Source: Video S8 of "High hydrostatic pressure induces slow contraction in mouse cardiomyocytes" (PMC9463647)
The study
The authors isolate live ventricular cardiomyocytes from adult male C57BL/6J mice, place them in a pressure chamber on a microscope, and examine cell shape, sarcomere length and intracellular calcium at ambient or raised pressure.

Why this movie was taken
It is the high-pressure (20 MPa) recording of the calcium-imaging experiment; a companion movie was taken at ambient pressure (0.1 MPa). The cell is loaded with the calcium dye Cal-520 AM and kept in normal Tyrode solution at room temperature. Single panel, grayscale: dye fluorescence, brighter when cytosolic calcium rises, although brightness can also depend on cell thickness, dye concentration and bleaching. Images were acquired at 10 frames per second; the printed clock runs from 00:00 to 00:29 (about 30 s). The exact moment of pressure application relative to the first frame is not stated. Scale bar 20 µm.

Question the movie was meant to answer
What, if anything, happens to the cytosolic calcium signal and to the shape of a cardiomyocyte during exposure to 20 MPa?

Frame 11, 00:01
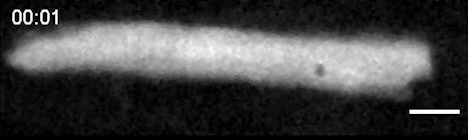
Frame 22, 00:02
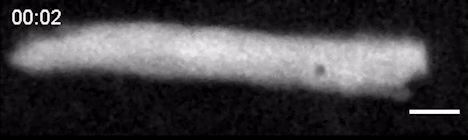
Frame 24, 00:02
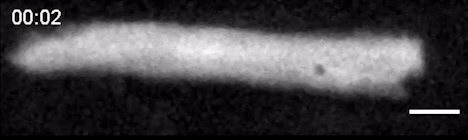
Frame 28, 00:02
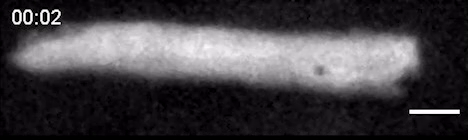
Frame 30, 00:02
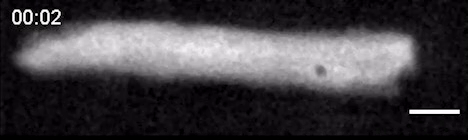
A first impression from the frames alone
Sustained 13% shortening with no visible Cal-520 transient, wave or cell-wide rise. Frames: both ends approach each other from just before 00:01, length falls from about 170 to 148 µm, the cell widens by about 7%, and it neither relengthens nor rounds up. Cal-520 shows only small flicker and a net dimming. Established: a twitch or calcium wave should give a large dye rise, followed by relengthening. Inference: pressure may engage myosin or thin filaments at near-resting calcium. Partial rigor or a small steady calcium rise are not excluded.

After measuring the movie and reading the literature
Pressure shortens heart cell without calcium burst
In one mouse heart muscle cell at 20 MPa, the cell slowly shortens by about 12% and stays short to the end with no burst or wave of calcium dye signal, which is what the source paper already reports, showing this same cell.

A resting heart cell normally contracts because a burst of calcium unlocks its thin filaments. Here a cell shortens without such a burst. The first reader asked whether that is real, and whether pressure engages myosin at resting calcium.

What could not be tested comes first. The dye has one wavelength, and there is no pressure trace, pressure release, calcium buffering or selective inhibitor. Resting calcium and the molecular cause are therefore inferences.

The observation holds in the one cell shown. It goes from 177 to 155 µm (-12.5%), widens 7.4% and stays short, with a time constant near 3.5 s. Shortening starts at about 0.8 s, just after a 4 µm displacement without length change, and proceeds in two bursts. Mean dye brightness never exceeds its start by more than 0.7% and ends 4.5% lower. Synthetic waves of 10% would have been detected at any stage tested; a 5% wave would not. Real waves in S7 are 3.5-5-fold.

Controls agree but are single cells. Neither 0.1 MPa cell shortens appreciably (2 of 2), nor does the BDM-treated cell at 20 MPa (1 of 1), while an unstained cell at 20 MPa loses at least 7.7%. In S7 the visible ends of both resting cells retract, but their lengths cannot be measured. One of three outlined cells there does show waves, so pressure does not abolish them.

Several measurements speak against strictly resting calcium. In solution Cal-520 dims 13-15% at 20 MPa, yet this cell dims only 3-5% early on. The paper's mean trace then climbs under pressure while ambient cells fade. Thickening, the time course of pressure, or a small calcium rise could explain this. On the other side, most shortening precedes the climb, and S7 cells at 20 MPa dim strongly, so bleaching cannot be corrected across recordings. The interpretation is therefore only partly supported.

None of it is new. Title, abstract, Table 1, the legend of this movie and Figure 3A, which shows this same cell, report it; Figures 1, 2, S2 and S3 show the sarcomere shortening and BDM block; the authors discuss the slow-leak and thickness caveats and the thin-filament model. Skeletal muscle work reports pressure-insensitive resting tension to 10 MPa, and Fluo-4 work the same kind of dye loss.

Two small residues remain: printed dye slopes that look ten times shallower than the plotted curves, and the two bursts, which might follow pump strokes. Neither changes the verdict: a sound observation that is the paper's own headline.

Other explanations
1. Slow or small calcium rise masked by quench and bleaching (about 45% that it contributes; raised by the authors). For: the smaller-than-expected dye drop; Fig 3B by eye, 20 MPa 0.55 to 0.475 then up to 0.535, 0.1 MPa 0.60 to 0.45; S8 integrated dye falls 4.5% from about 1 s to the end against about 20% over the movie in a fixed box in S9. Against: S7 at 20 MPa dims strongly (b1 58.8 to 33.2, b2 37.7 to 26.1), so bleaching differs between recordings; the Fig 3B climb starts after about 5 s, when most of the S8 shortening is over. The 5 s argument compares a group mean with one cell.
2. Rigor or ATP loss (about 5%). Against: plateau to 30 s, BDM block (non-selective). Fig S5 shows that some pressed cells do collapse after 200 s, beyond this movie, so later injury in this cell is untested.
3. Passive compression (<3%): width rises, BDM abolishes it.
4. Photodamage or dye (<3%): S9 keeps its length, unstained S4 shortens; 1 cell each.
5. Flow, tilt or focus (<5% for the shortening): the 4 µm jump leaves length unchanged, and width rises as length falls. S9 does show a flow or focus disturbance (-24% to -37% at 3 s), so brightness in this chamber is not disturbance-free.

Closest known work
PMC9463647 (opened): same result, same cell; nothing is left as new in the observation, only frame-level timing and the detection limit of the wave test. PMC10003533 (passages opened): skeletal muscle under pressure; resting tension insensitive (0.1-10 MPa), twitch and submaximal tension potentiated, maximal tension depressed; differs in tissue and in measuring force, and resting fibres do not contract. PMC5072694 (passages opened): Fluo-4 loses 31% and Fura Red 10% per 100 MPa and calcium affinity falls with pressure; same dye caveat, in solution, different dyes.

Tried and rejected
Pixel-wise max F/F0 over all of S7 was contaminated by moving cells; replaced by fixed boxes. The first S8 pixel test covered frames 61-300 only, missing the main shortening; replaced by a 300-frame test with injected waves. Frame flicker as calcium: 0.8%, left-right correlation 0.03, so not cell-wide. S9 dip and bumps as calcium: a bright object drifts past and sharpness changes, so read as flow or focus. Clean lengths for S7 cells: rejected, one end hidden. Bleach-corrected calcium for S8: rejected, bleaching differs across recordings.

